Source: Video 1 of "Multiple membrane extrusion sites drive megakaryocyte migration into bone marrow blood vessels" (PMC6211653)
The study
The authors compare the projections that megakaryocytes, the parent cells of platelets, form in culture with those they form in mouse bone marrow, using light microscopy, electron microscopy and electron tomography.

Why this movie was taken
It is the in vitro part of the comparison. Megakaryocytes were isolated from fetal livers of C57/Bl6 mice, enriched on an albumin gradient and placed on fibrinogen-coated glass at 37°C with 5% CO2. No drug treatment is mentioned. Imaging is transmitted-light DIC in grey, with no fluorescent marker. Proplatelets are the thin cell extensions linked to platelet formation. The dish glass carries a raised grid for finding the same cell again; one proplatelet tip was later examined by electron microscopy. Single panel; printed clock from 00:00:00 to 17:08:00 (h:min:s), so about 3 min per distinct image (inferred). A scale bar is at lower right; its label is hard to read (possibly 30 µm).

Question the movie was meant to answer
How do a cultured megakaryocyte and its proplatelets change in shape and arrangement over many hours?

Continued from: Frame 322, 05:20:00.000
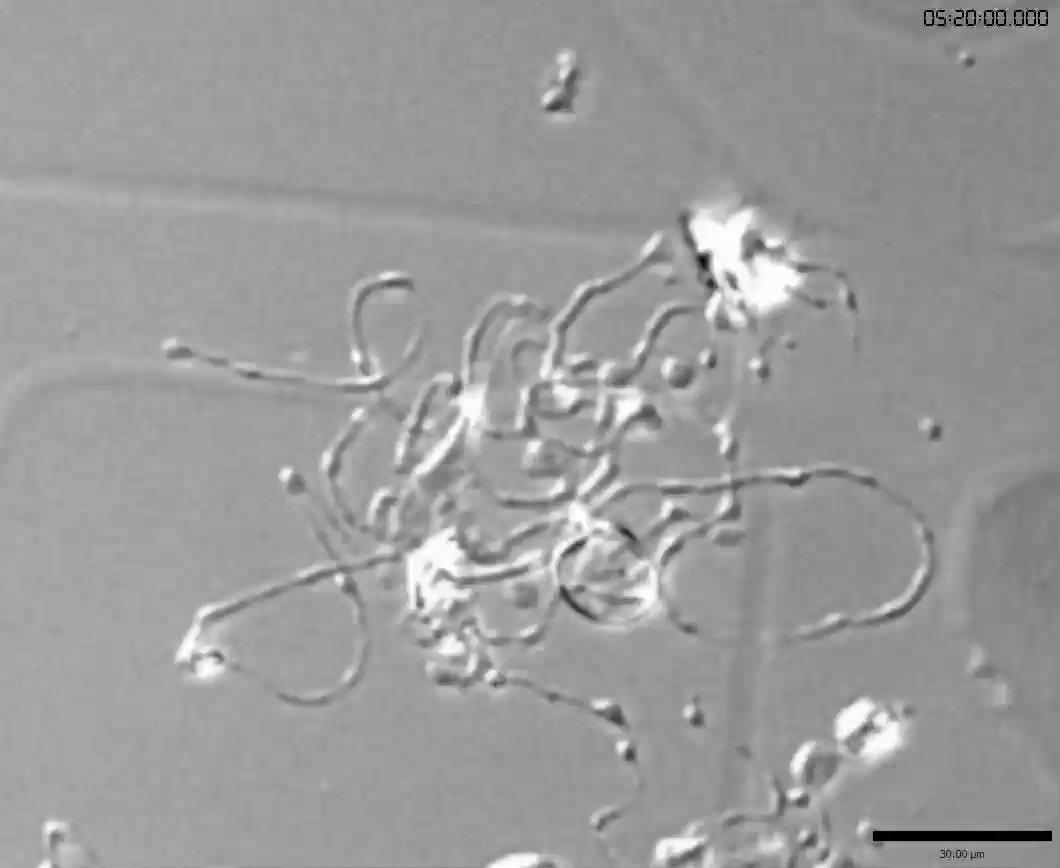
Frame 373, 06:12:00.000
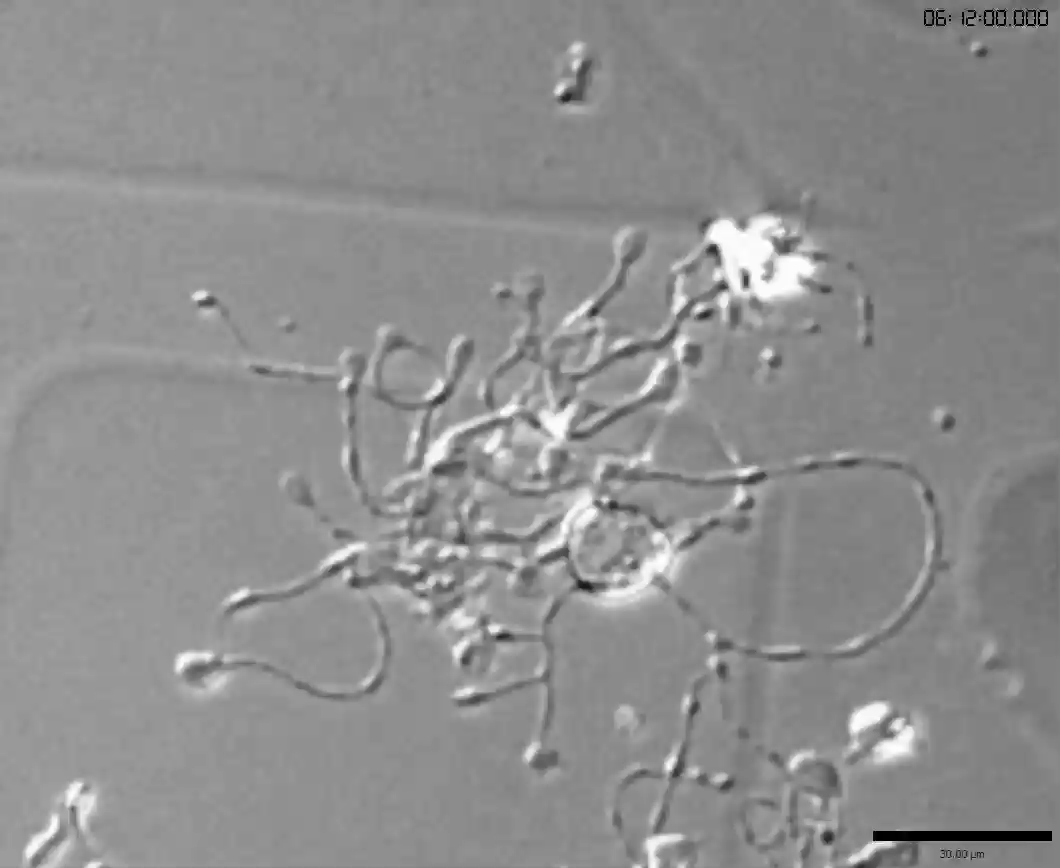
The lower megakaryocyte is spending its remaining compact material on shafts and swollen ends. The refractile cluster that had grown at the thin sheet opens between about 05:38 and 05:56 into a loose mesh of short shafts, probably as packed membrane and microtubule loops unfold. Several shafts facing the upper cell now end in bulbs up to about 5 µm wide, consistent with microtubules coiling back and cytoplasm collecting there.

The two hooked shafts whose tips met at 04:44 part by 06:04, one keeping the larger bulb. Their contact was therefore probably adhesion rather than fusion, though a faint strand may remain.

Below the sheet, the long beaded chain breaks up by 05:38. Short arms replace its base and re-extend into a branched shaft about 20 µm long, while an outer piece appears separate; a hidden thread cannot be excluded. The large loop keeps its size, but beaded shafts now meet its lower bend, by connection or overlap. The upper cell stays compact.

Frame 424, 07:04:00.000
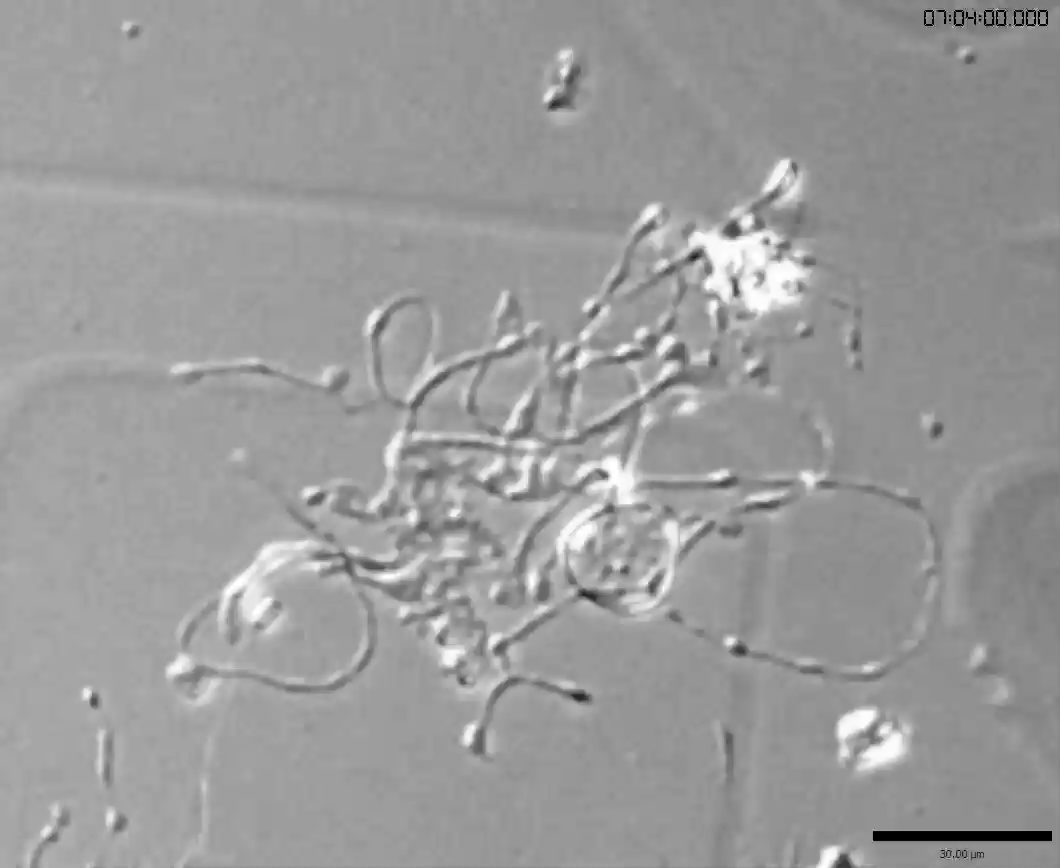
The lower megakaryocyte is unpacking more of its core into shafts, while the upper one begins to extend again. At the base of the hooked shafts, refractile material gathers by 06:20, fans out, and becomes thin curved strands by 07:04, probably folded membrane and microtubule loops springing open. Clumped material facing the upper cell gives way to long crossing shafts. The granular body's bright rim thins as its outline widens to about 20 µm, suggesting that surrounding cytoplasm has been drawn off or the body has flattened.

The upper cell shows a small looped knob from about 06:32. It stands clear of the compact body by 06:48 and by 07:04 is a projection about 14 µm long with a looped tip. This looks more like proplatelet extension than blebbing, so its compaction was not terminal.

An outer dumbbell about 29 µm long loses its thick connection by 06:38, but a faint thread still appears to tether it. The hooked tips meet again, supporting reversible adhesion. The beaded shafts below the large loop leave by 06:28 while the loop persists, so they probably belonged to a drifting neighbour.

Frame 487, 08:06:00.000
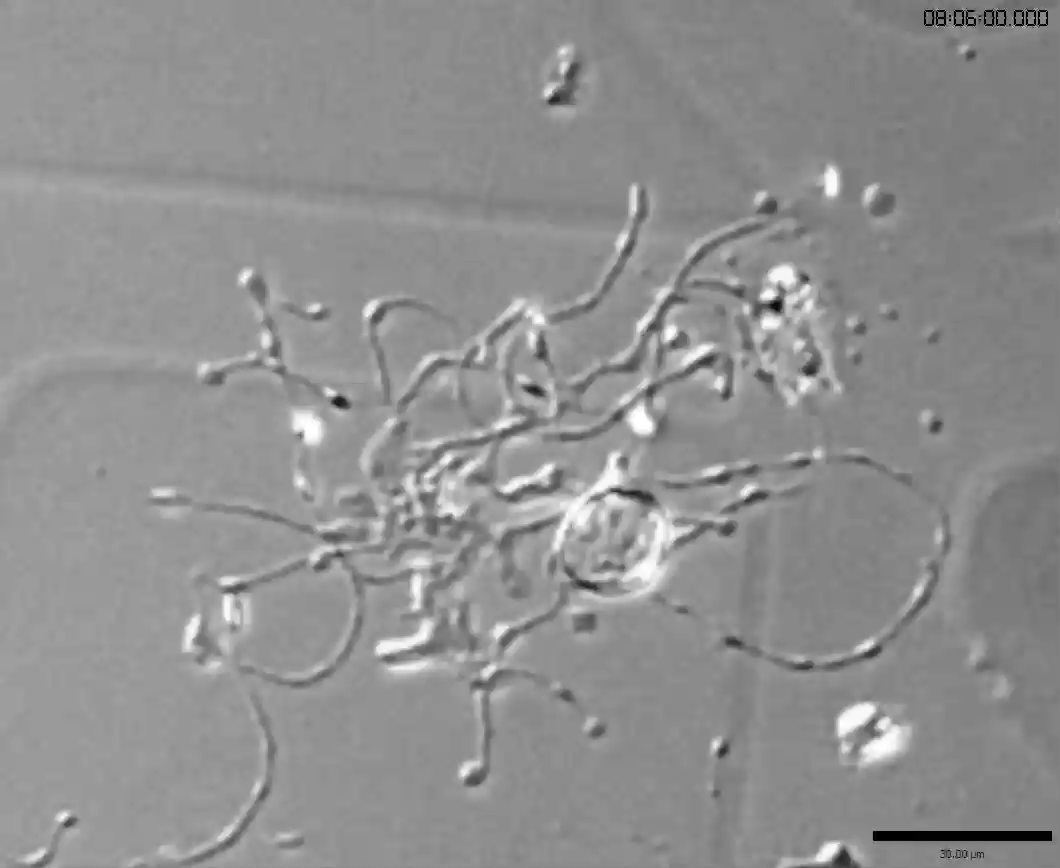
The upper megakaryocyte is unpacking again, which strengthens the view that its compaction was reversible. Its core stays tight until 07:44, then loosens by 08:06 into a smaller granular remnant as long, smooth shafts run from beside it toward the lower cell. The 14 µm projection becomes part of a long shaft, yet its tip moves only several micrometres by 07:44. Folded shaft was therefore probably paid out at its base. Far-side beads remain without visible links.

In the lower cell, refractile material at the hooked shafts condenses and shifts until 07:34; by 07:44 a long shaft crosses the outer dumbbell, and by 08:06 they form a branched figure. Joining and overlap look alike here. The hooked pair opens apart while a neighbouring proplatelet's shaft reaches it.

The bright body beside the granular body moves off by 07:34, so it was probably a small cell or mobile fragment, not a fixed shaft junction. The large loop and granular body hold their size.

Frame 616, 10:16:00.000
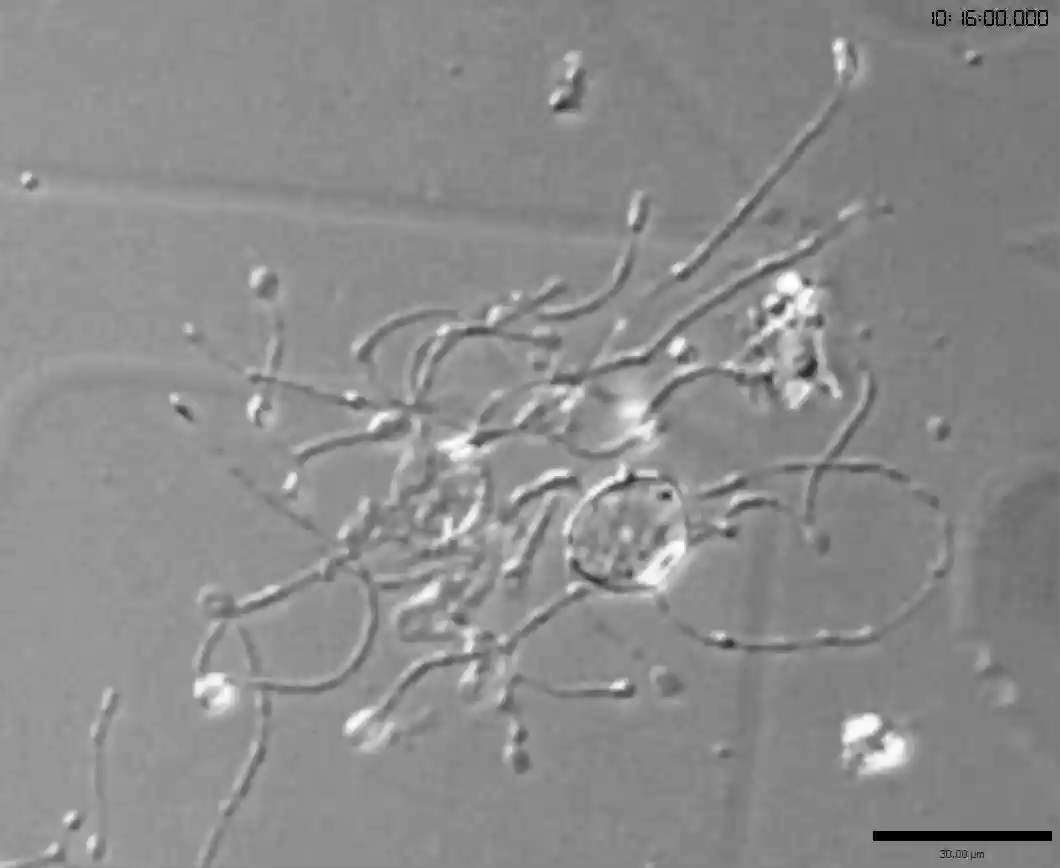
The megakaryocytes keep converting core material into proplatelets, and the upper cell now clearly adds reach. Its longest shaft already runs about 48 µm from a branch point beside the granular remnant. Between 08:28 and 08:48 it lies over, stands upright, drops and rises again without lasting gain, so this is bending rather than growth. Its bulbous tip then lengthens the shaft to about 60 µm by 09:10, roughly 0.6 µm/min, which fits microtubule sliding. It hooks over at 09:32 and straightens by 09:54; length then stalls near 60 µm, with the base faint.

As shafts clear from the lower mass, a second rounded granular body emerges, about 14 µm wide, beside the 20 µm one. It may be another megakaryocyte's core, so my two-cell count is less secure. Refractile folds below it become a shaft ending in a bright bulb.

An arc between the upper remnant and the large loop ends as a 30 µm rod with no visible link. Release is possible, but hidden threads remain plausible. The crossed outer dumbbell and long shaft stay together for about two hours as their arms swing, favouring adhesion or joining over chance overlap.

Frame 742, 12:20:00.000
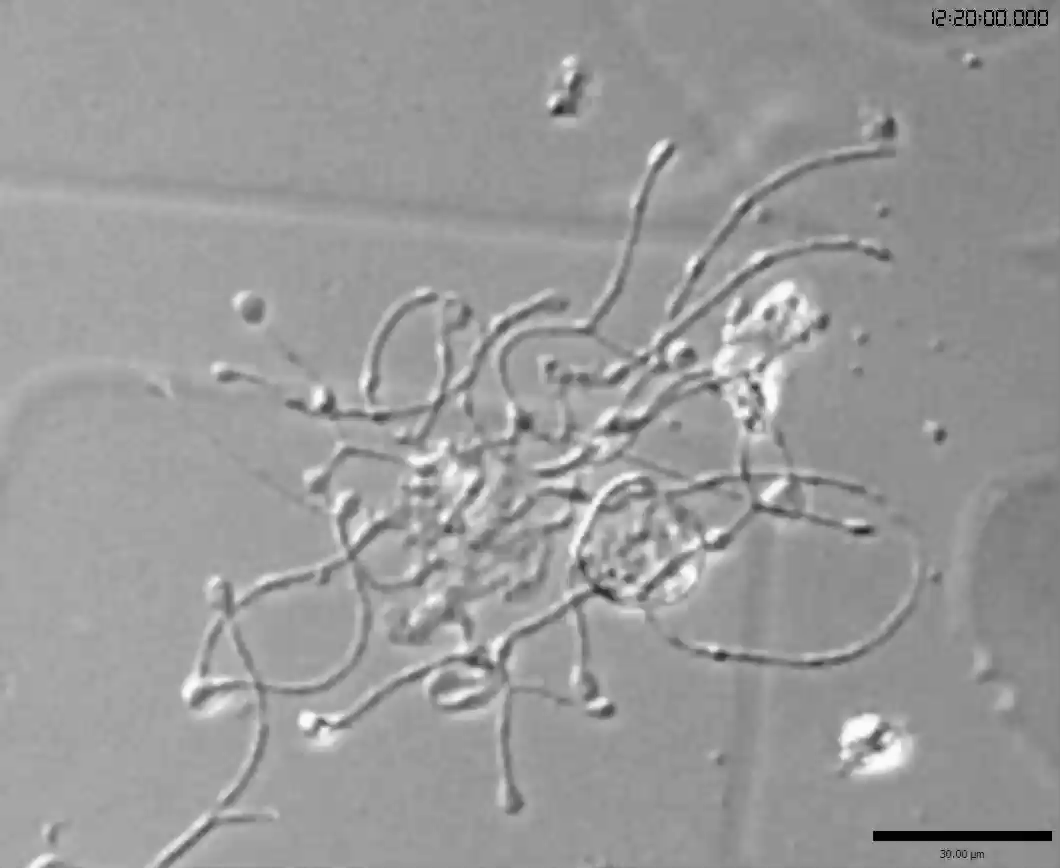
The megakaryocytes are now mostly unwinding and straightening shafts they already have, with little gain in reach. Around the 20 µm granular body, the bright rim opens from the ring into a hook by 12:20. The rim was therefore probably at least partly a proplatelet wound around the body, so its earlier thinning need not mean drained cytoplasm. The second granular body loses its outline among short folded shafts, weakening the case for a third core.

The upper cell's longest shaft bows over without extending farther. A neighbouring shaft loops back until 11:40, then straightens by 12:00, its tip ending only about 10 µm farther out. The apparently free 30 µm rod was probably tethered, since by 10:36 a branched shaft joins the upper remnant to that area.

Between 11:18 and 11:40 the outer dumbbell's inner bulb shifts along the long shaft; by 12:20 only a thread joins the two bulbs, consistent with cytoplasm draining into them. Below, two tips gain only 8–9 µm, about 0.07 µm/min, suggesting slower net elongation there.

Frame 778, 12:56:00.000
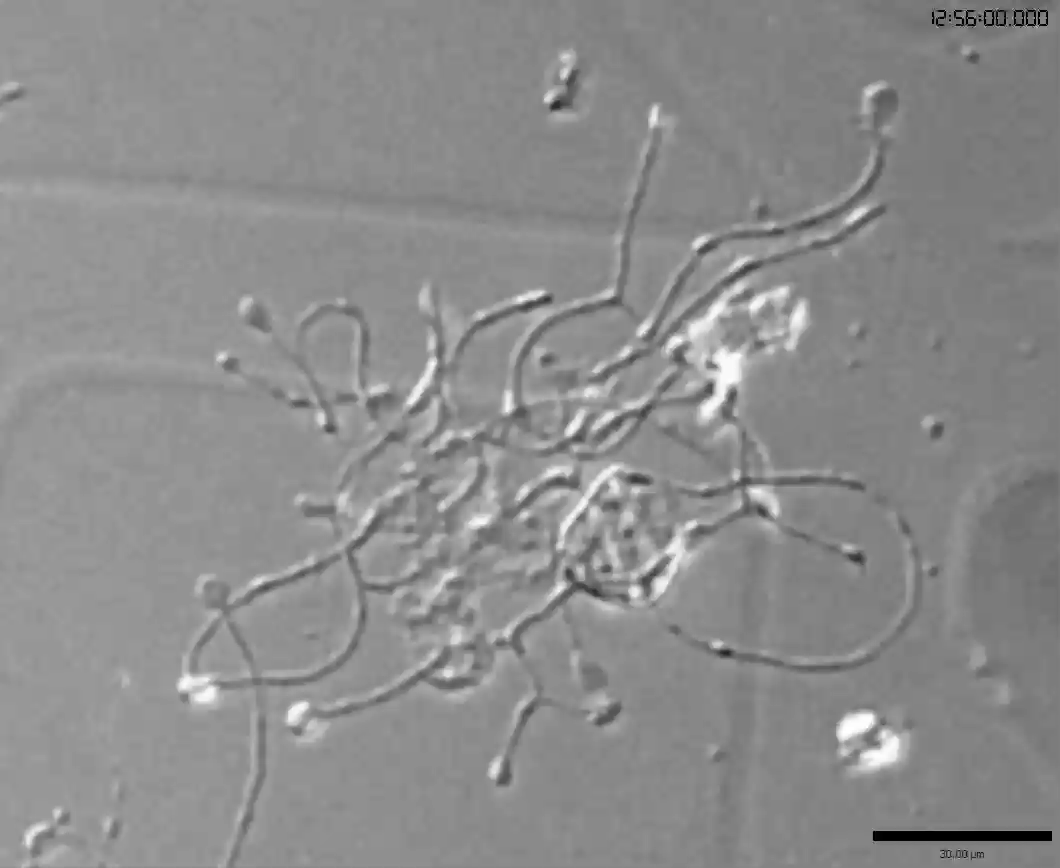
The megakaryocytes are mainly bending and repositioning existing proplatelets. By 12:28 the upper cell's longest shaft has turned its tip upward into an S-bend, ending in a bulb that looks about 6 µm wide by 12:56, while its neighbour straightens. Both changes suggest elastic microtubule bundles shifting under changing bends, with microtubules perhaps coiled in the bulb. A third tip gains about 7 µm, but its branch point moves outward almost equally and the arm stays near 31 µm, so shaft was probably paid out at the base.

Below the lower cell, a straight shaft bows, loses its visible base link by 12:40, then reappears tethered by a thin strand. Its tip ends about 4 µm nearer the cell and a neighbouring tip scarcely moves, so the slow elongation I suggested there did not continue. A nearby stalk thins beside a broad bulb, consistent with cytoplasm draining outward, although defocus could contribute.

The large loop persists; no release is certain.

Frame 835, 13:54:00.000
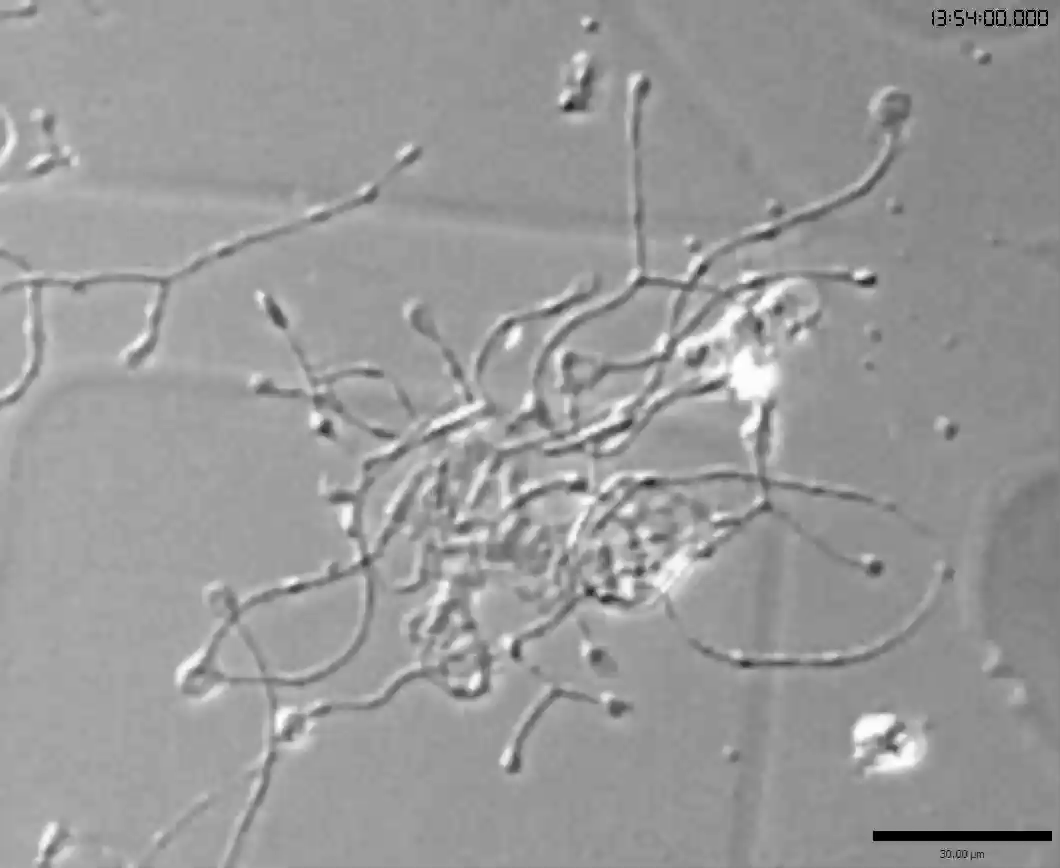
The two megakaryocytes mostly swing, fold and unfold existing proplatelets, with little gain in reach. The upper cell's formerly straight shaft bends up by 13:06, swings down by 13:26 and ends in a small bulb by 13:54, consistent with an elastic microtubule bundle and cytoplasm collecting at its end. The S-bent shaft and its large bulb hold position. A short, bright-tipped projection reaching about 20 µm from the core at 13:26 merges with the core by 13:38, stands out again as a bulb by 13:42 and is gone by 13:54, as refractile material there brightens. Its return within minutes makes folding over the core likelier than true retraction.

In the lower mass, crumpled material resolves into separate strands and the rim over the granular body loosens, so winding shafts are probably still being released. The large loop's far arc fades by 13:26, is continuous at 13:44 and shows a gap again, so the present gap does not prove severing.

A neighbour's branched proplatelet enters the field, its tip advancing about 40 µm between 13:26 and 13:44, too fast for sliding alone; unfolding, swinging or drift is more likely.

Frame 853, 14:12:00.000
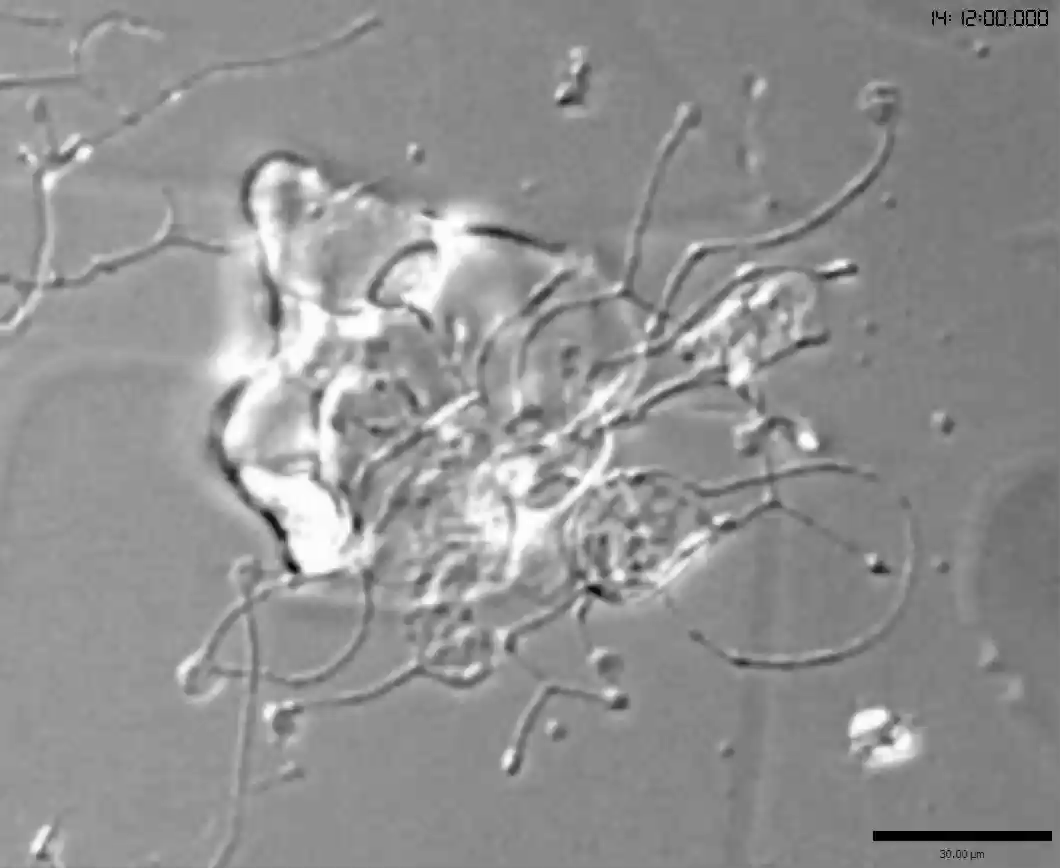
A large cluster, probably loosely held megakaryocytes or other culture cells, drifts over the lower megakaryocyte; the megakaryocyte itself is not swelling. Refractile clumps cross outside the network at 14:06 and 14:08, then by 14:12 one about 70 µm wide covers the lower mass, far too fast for spreading or growth. Proplatelets remain visible through it, so it probably floats above them. Contact is uncertain, and the hidden outer arms cannot be judged.

Near the arms, a bulb-ended shaft about 28 µm long appears by 14:04 and is gone by 14:08, before the cluster covers it; rapid unfolding and refolding or passage of a drifting fragment could explain this. The neighbour's proplatelet swings by about 20 µm at 13:58 and is back by 14:02, before any clump is in view, so it bends without the cluster. One of its branches meets an outer-arm bulb at 13:58–14:00, by contact or overlap.

The upper cell unpacks: its bright core material disperses, and a blunt shaft protrudes beside it from 14:04. Its bulb-tipped side arm swings about 10 µm but stays near 32 µm long, showing bending without elongation.

